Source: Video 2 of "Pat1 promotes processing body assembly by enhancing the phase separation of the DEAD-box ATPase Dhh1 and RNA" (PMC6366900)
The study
The authors ask how processing bodies (PBs), cytoplasmic granules of mRNA and proteins, are regulated in Saccharomyces cerevisiae, and what the PB proteins Pat1 and Dhh1 (a DEAD-box ATPase) and their interaction do in it.

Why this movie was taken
It tests a Pat1 mutant without starving the cells of glucose. The cells express pat1 4A-Dhh1, in which the DETF motif, the reported Dhh1-binding site, is changed to four alanines. They were grown in glucose medium and treated with 10 µM hippuristanol, a drug that inhibits eIF4A and so translation initiation. A companion movie shows wild-type PAT1 cells. Dhh1-GFP and Dcp2-mCherry mark two PB proteins; overlapping foci are counted as PBs. Three panels show the same field: left, probably Dhh1-GFP; middle, probably Dcp2-mCherry; right, merge (green and red). The panels are unlabelled, so this is inferred from the merge colours. Widefield fluorescence, single plane, every 5 min for 2 h, played at 7 fps; some file frames are repeats. No clock or scale bar visible.

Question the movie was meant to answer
Does the distribution of Dhh1 and Dcp2 change in these mutant cells during hippuristanol treatment, and if so when, where, and do the two coincide?

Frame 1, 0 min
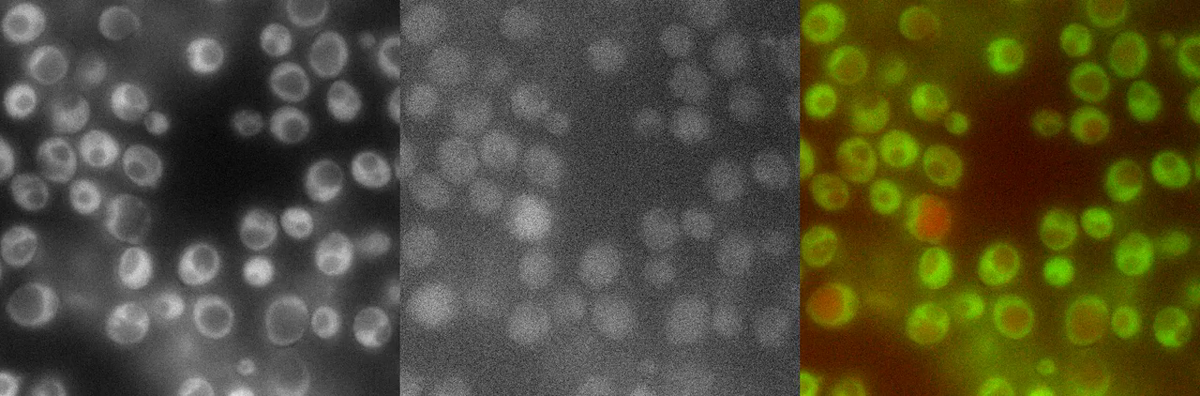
These budding yeast carry two parts of the machinery that silences and destroys mRNA: Dhh1, a DEAD-box ATPase that binds RNA, and Dcp2, the catalytic subunit of the decapping enzyme. From other work, Pat1 binds Dhh1, and Dhh1's own ATPase cycle favours PB disassembly (PMC5096884); Pat1 may therefore help PBs condense partly by promoting Dhh1 assembly, which is what this experiment probes. Hippuristanol blocks eIF4A, so ribosomes should run off and leave mRNA free to enter PBs even though glucose is plentiful. Because the 4A change removes Pat1's reported Dhh1-binding motif, the cells test whether that mRNA supply is enough without this contact.

At the start the cells hold Dhh1 dispersed: Dhh1-GFP fills the cytoplasm smoothly and surrounds large dim compartments, mostly vacuoles judging by their size, with no distinct foci. Dcp2-mCherry also shows no puncta, but its weak, noisy signal spreads over whole cell bodies, vacuole region included, so autofluorescence probably contributes and small Dcp2 foci could be missed. Two cells are brighter in the mCherry channel; the brightest has little Dhh1-GFP and may be unhealthy. No PBs are detectable in this plane, the baseline for any later response.

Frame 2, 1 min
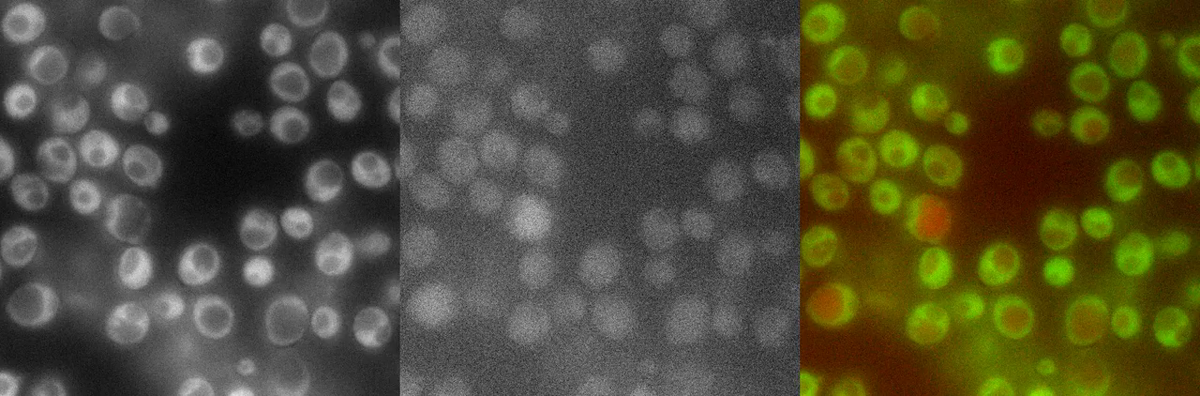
The cells show no response yet: Dhh1-GFP remains dispersed through the cytoplasm, and neither it nor Dcp2-mCherry forms foci. Because images were taken only every 5 min, this frame is probably a repeat of the first time point, so it says nothing about how quickly hippuristanol acts.

One earlier reading can be sharpened. The cell brightest in the mCherry channel does not simply lack Dhh1-GFP; it keeps Dhh1 in a cytoplasmic crescent pushed to one side by a large compartment, probably the vacuole, and the mCherry-channel signal fills that compartment. Dcp2 working in decapping should be in the cytoplasm, so this signal is more likely vacuolar autofluorescence, or mCherry left after the fusion protein was degraded there, since mCherry resists vacuolar proteases. Either way, it should not be counted as a PB.

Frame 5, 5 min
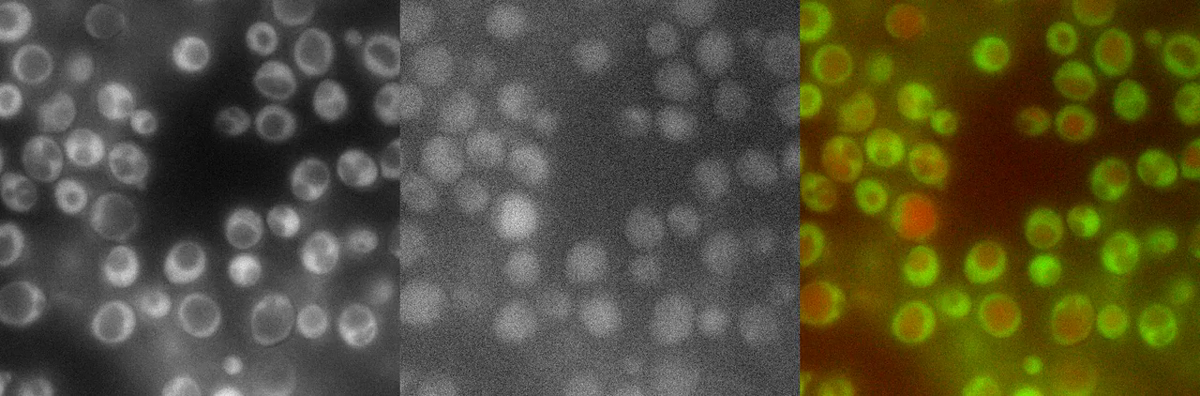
The mutant cells keep Dhh1 dispersed at what is probably the first new time point. Dhh1-GFP remains smooth in the cytoplasm, and Dcp2-mCherry shows no puncta that could coincide with it. The brighter Dhh1 areas are broad wedges between the dark compartments and the cell edge, so they are probably thicker cytoplasm rather than condensates.

What did change is the internal layout: in several cells the vacuole-like compartments have shifted or show a different outline, and Dhh1 fills the space around them. Vacuoles could have moved or remodelled, but cells rolling or a small focus change would look the same, so this is not evidence of a drug response. The absence of foci could mean that too little mRNA has left ribosomes so far, or that freed mRNA does not condense well without the Pat1–Dhh1 contact; 5 min cannot separate these.

In the cell brightest for mCherry, Dhh1 still forms a crescent on one side, now clearly continued by a thin rim around the mCherry-filled interior, supporting the vacuolar reading.

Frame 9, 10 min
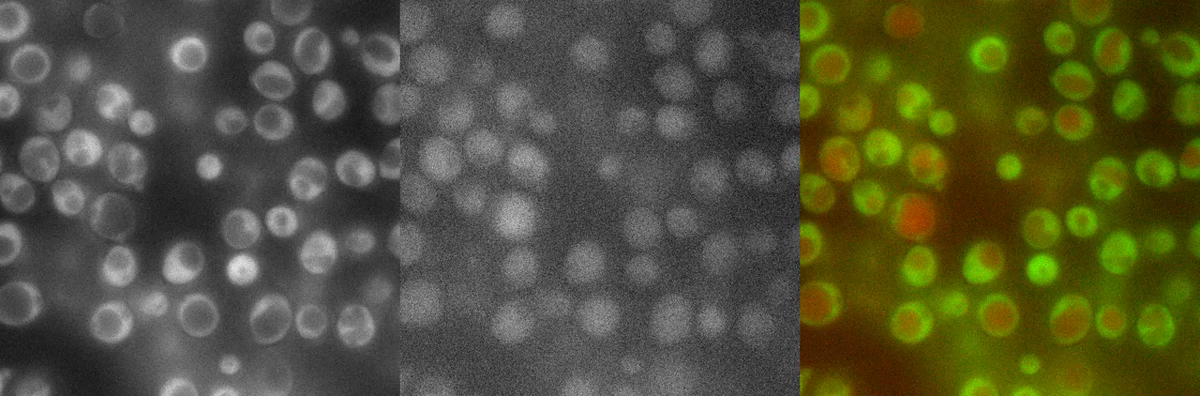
The mutant cells still keep Dhh1 dispersed 10 min into the movie. Dhh1-GFP stays smooth in the cytoplasm, and Dcp2-mCherry gives only whole-cell signal, so no PBs are detectable in this plane. In other yeast work, losing eIF4A from mRNA on glucose withdrawal lets polysomes collapse within about 10 min (PMC7618711). If hippuristanol acts that fast here, these cells may already contain untranslated mRNA. Even so, the absence of foci says little yet about condensation: wild-type cells in the companion movie also show no clear PBs beyond an isolated speck at 10 min. Translation is not measured, and slow drug entry remains possible.

Dhh1 again redistributes around the vacuole-like compartments: in one small cell it goes from a one-sided wedge to a ring around a central dark compartment. Cell rotation or vacuole movement would explain this without any change in Dhh1 assembly.

A small cell filled with Dhh1-GFP now lies in the formerly empty gap. It has no attached mother, so it probably drifted in and settled rather than budding there.

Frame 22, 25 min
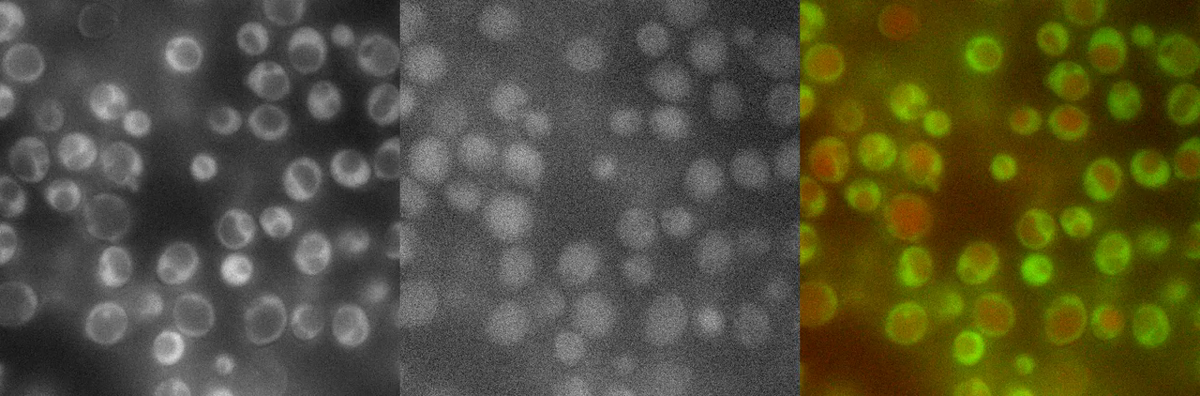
The mutant cells still do not assemble PBs 25 min into the movie. Dhh1-GFP stays smooth in the cytoplasm at every new time point, and Dcp2-mCherry forms no puncta that match it. If ribosome run-off is as fast as in other yeast work, mRNA supply alone should not be limiting. But in the wild-type companion movie PBs are only beginning by now, with a few Dcp2 foci at 25 min and little clear Dhh1 overlap, so the mutant's lack of foci is not yet a clear difference. Weak condensation without the Pat1–Dhh1 contact, ordinary slow assembly and poor drug entry all remain open.

Dhh1 keeps following the shifting vacuole-like compartments: one cell goes from a nearly even fill to a ring, then to a cytoplasmic band between two dark compartments. Neighbours change in different ways with no shared trend, which fits rolling cells or moving vacuoles better than a common drug response.

In one small cell the mCherry signal now looks compact, but it sits inside a Dhh1-poor compartment, so it is probably vacuolar rather than a PB. A fully formed cell also appeared by 15 min, probably by settling into the plane.

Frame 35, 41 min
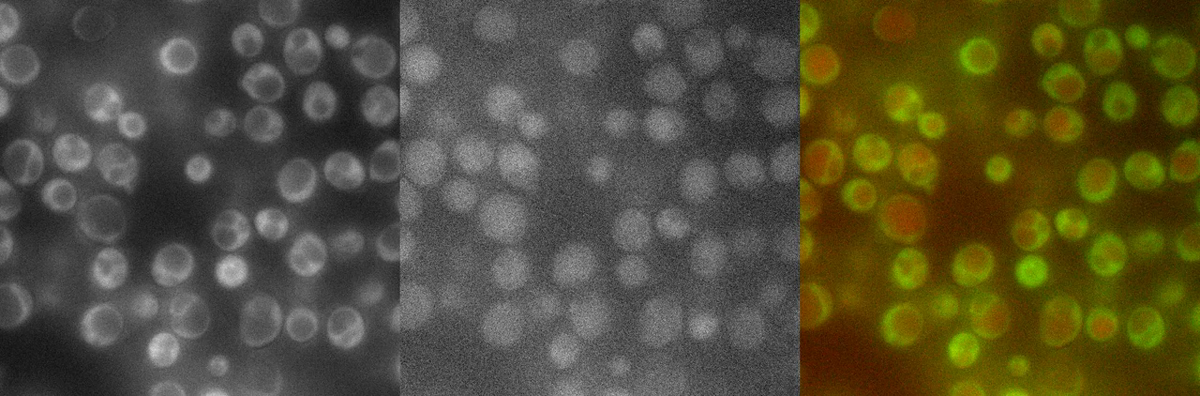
The mutant cells still assemble no PBs at 41 min. Dhh1-GFP stays spread through the cytoplasm, and Dcp2-mCherry forms no matching puncta. A faint Dhh1 patch in one cell at 25 min is gone by 30 min and has no clear Dcp2 partner, so it is not evidence of a PB. Wild-type cells in the companion movie have only scattered foci at this time, so the longer wait still does not show a condensation defect, and drug action remains unproven here. No bud clearly emerges or enlarges, which would fit blocked protein synthesis, though 16 min in one plane is a weak test.

The cytoplasm is rearranged more than Dhh1 assembly is. By 41 min, several cells that showed one dominant compartment show two or more, with Dhh1 in the bands between them; the brighter junctions are probably thicker cytoplasm. Vacuoles may have divided or more lobes may have come into focus. Other cells keep one large compartment, so a uniform drug response is not evident.

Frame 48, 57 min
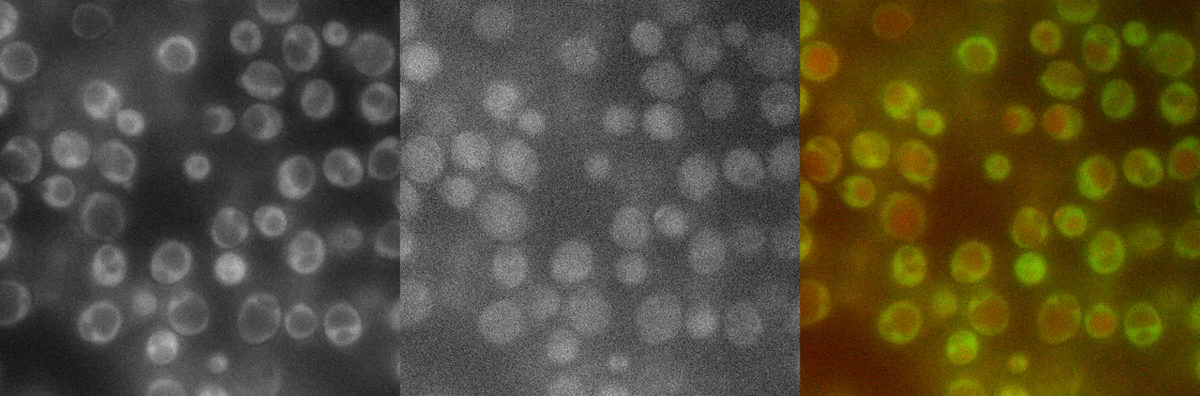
The mutant cells keep Dhh1 dispersed through 57 min: Dhh1-GFP stays smooth in the cytoplasm, with no lasting focus and no clear Dcp2-mCherry partner. Now the absence begins to mean something: wild-type cells in the companion movie form sharp foci carrying both proteins from about 45 min, with about three per field by now. A merely delayed response becomes less likely, but failed condensation still cannot be separated from weak drug action in these particular cells.

The internal compartments change reversibly. One cell goes from several compartments to a nearly even Dhh1 fill, then to two compartments split by a Dhh1 band, and finally to a rim around one dominant compartment. A larger neighbour loses a similar cytoplasmic band and later regains one. This weakens my earlier suggestion of vacuole division; rolling cells, moving vacuoles or slight focus changes fit better. Some smaller dark compartments could also be nuclei, which would exclude cytoplasmic Dhh1.

Two cells carry small pointed projections that were already there by 5 and 15 min and have not clearly enlarged since. That would fit stalled growth under blocked translation, but their identity is uncertain and one plane could miss growth.

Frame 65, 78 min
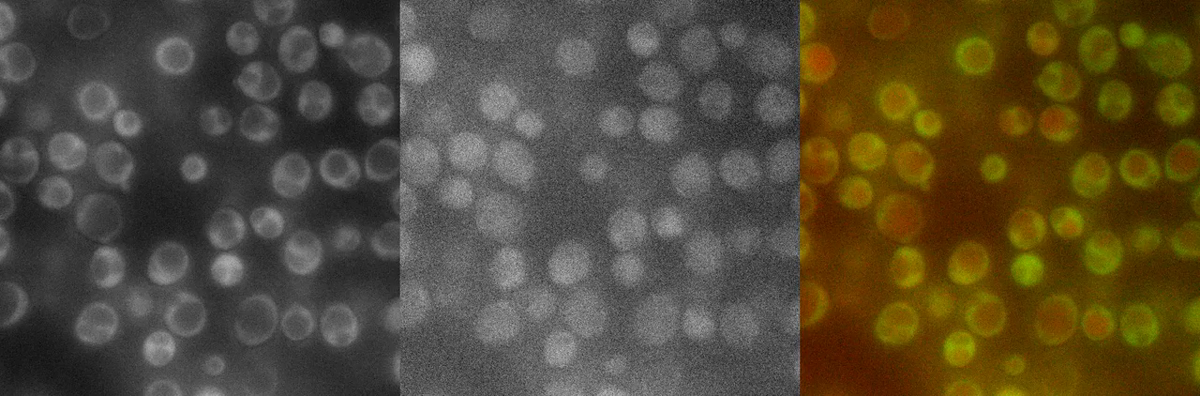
The mutant cells still do not assemble PBs by 78 min: Dhh1-GFP stays dispersed through the cytoplasm, and Dcp2-mCherry forms no clear puncta. One cell shows a faint Dhh1 spot within its dark central region at 68 min, but it is gone by 74 min and has no clear Dcp2 partner. It could be a strand of cytoplasm between vacuole lobes or a short-lived Dhh1 cluster, but it does not qualify as a PB.

Dhh1 continues to trace reversible changes in the compartments. The cell brightest for Dhh1 goes from nearly even fill to a ring around a central compartment at 68 min, then largely fills in again, as expected if the cell or its vacuole turns through the plane.

Two cells keep small pointed projections that do not visibly enlarge over these 21 min. If they are buds, growth in glucose should be noticeable in that time, so this modestly supports effective translation block and thus a condensation defect. Mating-like tips or misshapen walls remain possible.

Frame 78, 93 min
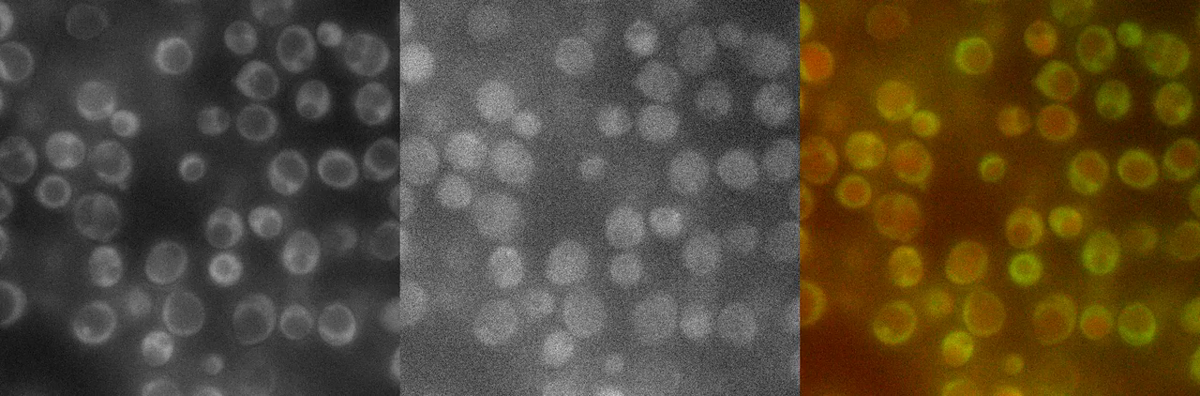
The mutant cells still assemble no PBs by 93 min: Dhh1-GFP remains dispersed in the cytoplasm, and Dcp2-mCherry forms no distinct puncta. One cell with a pointed projection shows a faint Dhh1 speck around 82–85 min, a single time point. It is gone by 88 min without a clear Dcp2 partner, so it could be a brief Dhh1 cluster or a cytoplasmic fold, but not a countable PB.

The compartments continue to move through the plane. The cell brightest for Dhh1 goes from nearly filled to having an off-centre compartment, fills again, and shows a ring by 93 min. Another cell briefly shows a small Dhh1-poor compartment ringed by cytoplasm, perhaps its nucleus or a vacuole lobe.

Both pointed projections are still present at 93 min. One looks blunter at 88 min and pointed again at 93 min, probably because the cell rolled, and neither clearly grows. This is still only weak support for a translation block, because rolling limits any judgement of bud growth.

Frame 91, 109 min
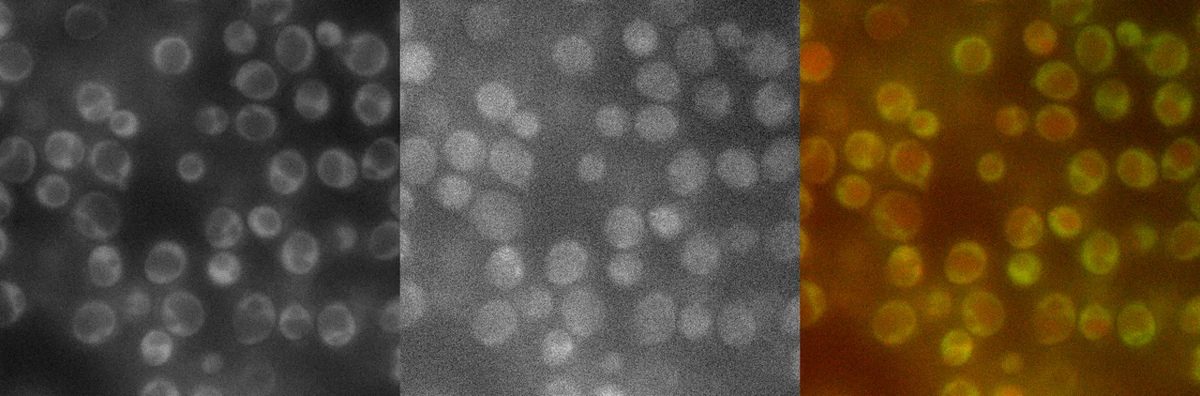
The mutant cells still assemble no clear PBs by 109 min: Dhh1-GFP remains spread through the cytoplasm, and Dcp2-mCherry forms no distinct puncta. The closest candidate is one cell's brighter Dhh1 patch against its edge around 98–102 min, where the mCherry-channel signal may also be slightly raised. The patch then broadens into the surrounding cytoplasm, and thicker cytoplasm would brighten both channels, so it is not a convincing PB.

Dhh1 keeps tracing compartments that turn or move within minutes. The cell brightest for Dhh1 goes from a ring to nearly filled, then to a broad crescent below a dark compartment, while a small cell goes from ring to crescent and back to a thin rim. Such reversals argue against a lasting drug-induced rearrangement.

The pointed projections remain without visible enlargement. This still fits, but does not prove, blocked growth; failed PB condensation remains likely only if the drug is working here.

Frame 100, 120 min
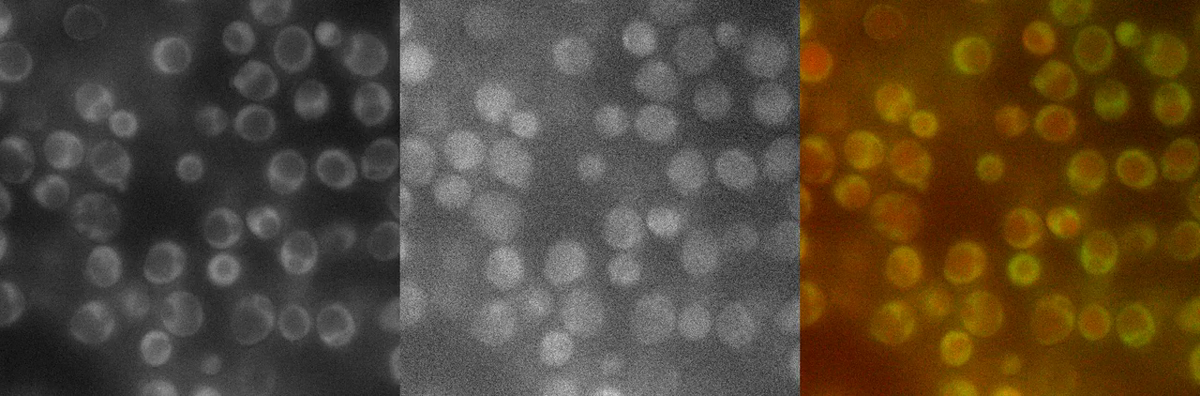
The mutant cells end the two hours without visible PBs: Dhh1-GFP remains spread through the cytoplasm, and Dcp2-mCherry forms no distinct matching puncta. The strongest Dhh1 accumulation is a wedge beside a round compartment in one small cell. It builds from 114 min and persists to 120 min, but it is broad and follows the compartment's edge, as thicker cytoplasm would.

Dhh1 otherwise continues to outline moving compartments. The cell brightest for Dhh1 stays nearly filled through 116 min, then shows a ring by 119 min; a neighbour's cytoplasmic band gives way to a rim around one dominant compartment. Cell rolling or vacuole movement explains both.

So neither protein shows a lasting redistribution, and no convincing overlap appears. Wild-type cells under the same treatment do respond: by this time their companion field has about a dozen sharp foci holding both Dhh1 and Dcp2. The Pat1–Dhh1 contact is therefore probably needed to condense mRNA released by initiation block. This movie alone cannot exclude poor drug action in these cells, or PBs too small, dim or out of plane to detect.

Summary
Dhh1 and Dcp2 join untranslated mRNA in PBs when condensation outpaces disassembly. From other work, Pat1 binds Dhh1, and Dhh1's ATPase cycle favours PB disassembly (PMC5096884); Pat1 may promote condensation through Dhh1. Hippuristanol should free mRNA from ribosomes by blocking eIF4A; the 4A mutation removes Pat1's reported Dhh1-binding site.

At 0 min Dhh1 filled the cytoplasm around vacuole-like compartments, and Dcp2-mCherry gave weak whole-cell signal without puncta. The same held at 10, 41, 93 and 120 min. Faint Dhh1 patches or specks near 25, 68, 82–85 and 98–102 min did not last and had no convincing Dcp2 partner; a broad wedge at 114–120 min followed a compartment's edge. Dhh1 instead switched between rings, bands and crescents, probably as cells rolled or vacuoles moved. Dhh1-GFP also dimmed steadily across the field without gathering into foci. In the wild-type companion movie, foci carrying both proteins appear from about 45 min and reach about a dozen in the field by the end. The mutant therefore probably fails to condense PBs, provided the drug acted equally in both strains.

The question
No lasting redistribution of either protein into foci is visible in these mutant cells, so there is no onset time or site to report. Dhh1 and Dcp2 share cell bodies, but they do not coincide in puncta; the compact mCherry signal in one small cell sits in a Dhh1-poor compartment. The frames at 0, 10, 41, 93 and 120 min show this.

The movie answers clearly for PBs as bright as those of wild-type cells, which stand out in both channels, but only partly for smaller ones: Dcp2 signal is weak, one plane is imaged, and dimming makes small late foci harder to see. Absence before about 45 min is not informative, because wild-type cells show few shared foci then too. The movie cannot show why PBs are absent; that needs evidence of translation block in the mutant.

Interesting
1. Dhh1-GFP dims while Dcp2-mCherry signal does not fade similarly. In tracked cells Dhh1-GFP falls to about two thirds of its early level between 10–20 min and the last three time points, and wild-type cells fall by about as much. Bleaching is most likely, and the dimming is not specific to the mutant; Dhh1 loss without new synthesis could contribute in both. I am confident of the dimming, not its cause. Compare unilluminated cells, immunoblots and a drug-free control.

2. The cell brightest for mCherry at 0 and 10 min resembles its neighbours by 41 min, although its Dhh1 rim remains; a second bright cell fades to neighbour level by 15 min. Their vacuoles may have lost a fluorescent pigment or mCherry fragment, or the pigment bleached, though a Dhh1-poor, mCherry-bright wild-type cell stays bright throughout. The decline is fairly clear; its source is uncertain. Image untagged cells with a vacuole dye, and test for free mCherry in wild-type and protease-deficient strains.

3. Two cells' pointed projections persist without visible enlargement, one from 5 min and the other from about 15 min to the end. They could be buds stalled by translation block, or abnormal walls. Confidence is low. Stain bud necks and chitin, image in z, and wash out the drug while measuring protein synthesis.

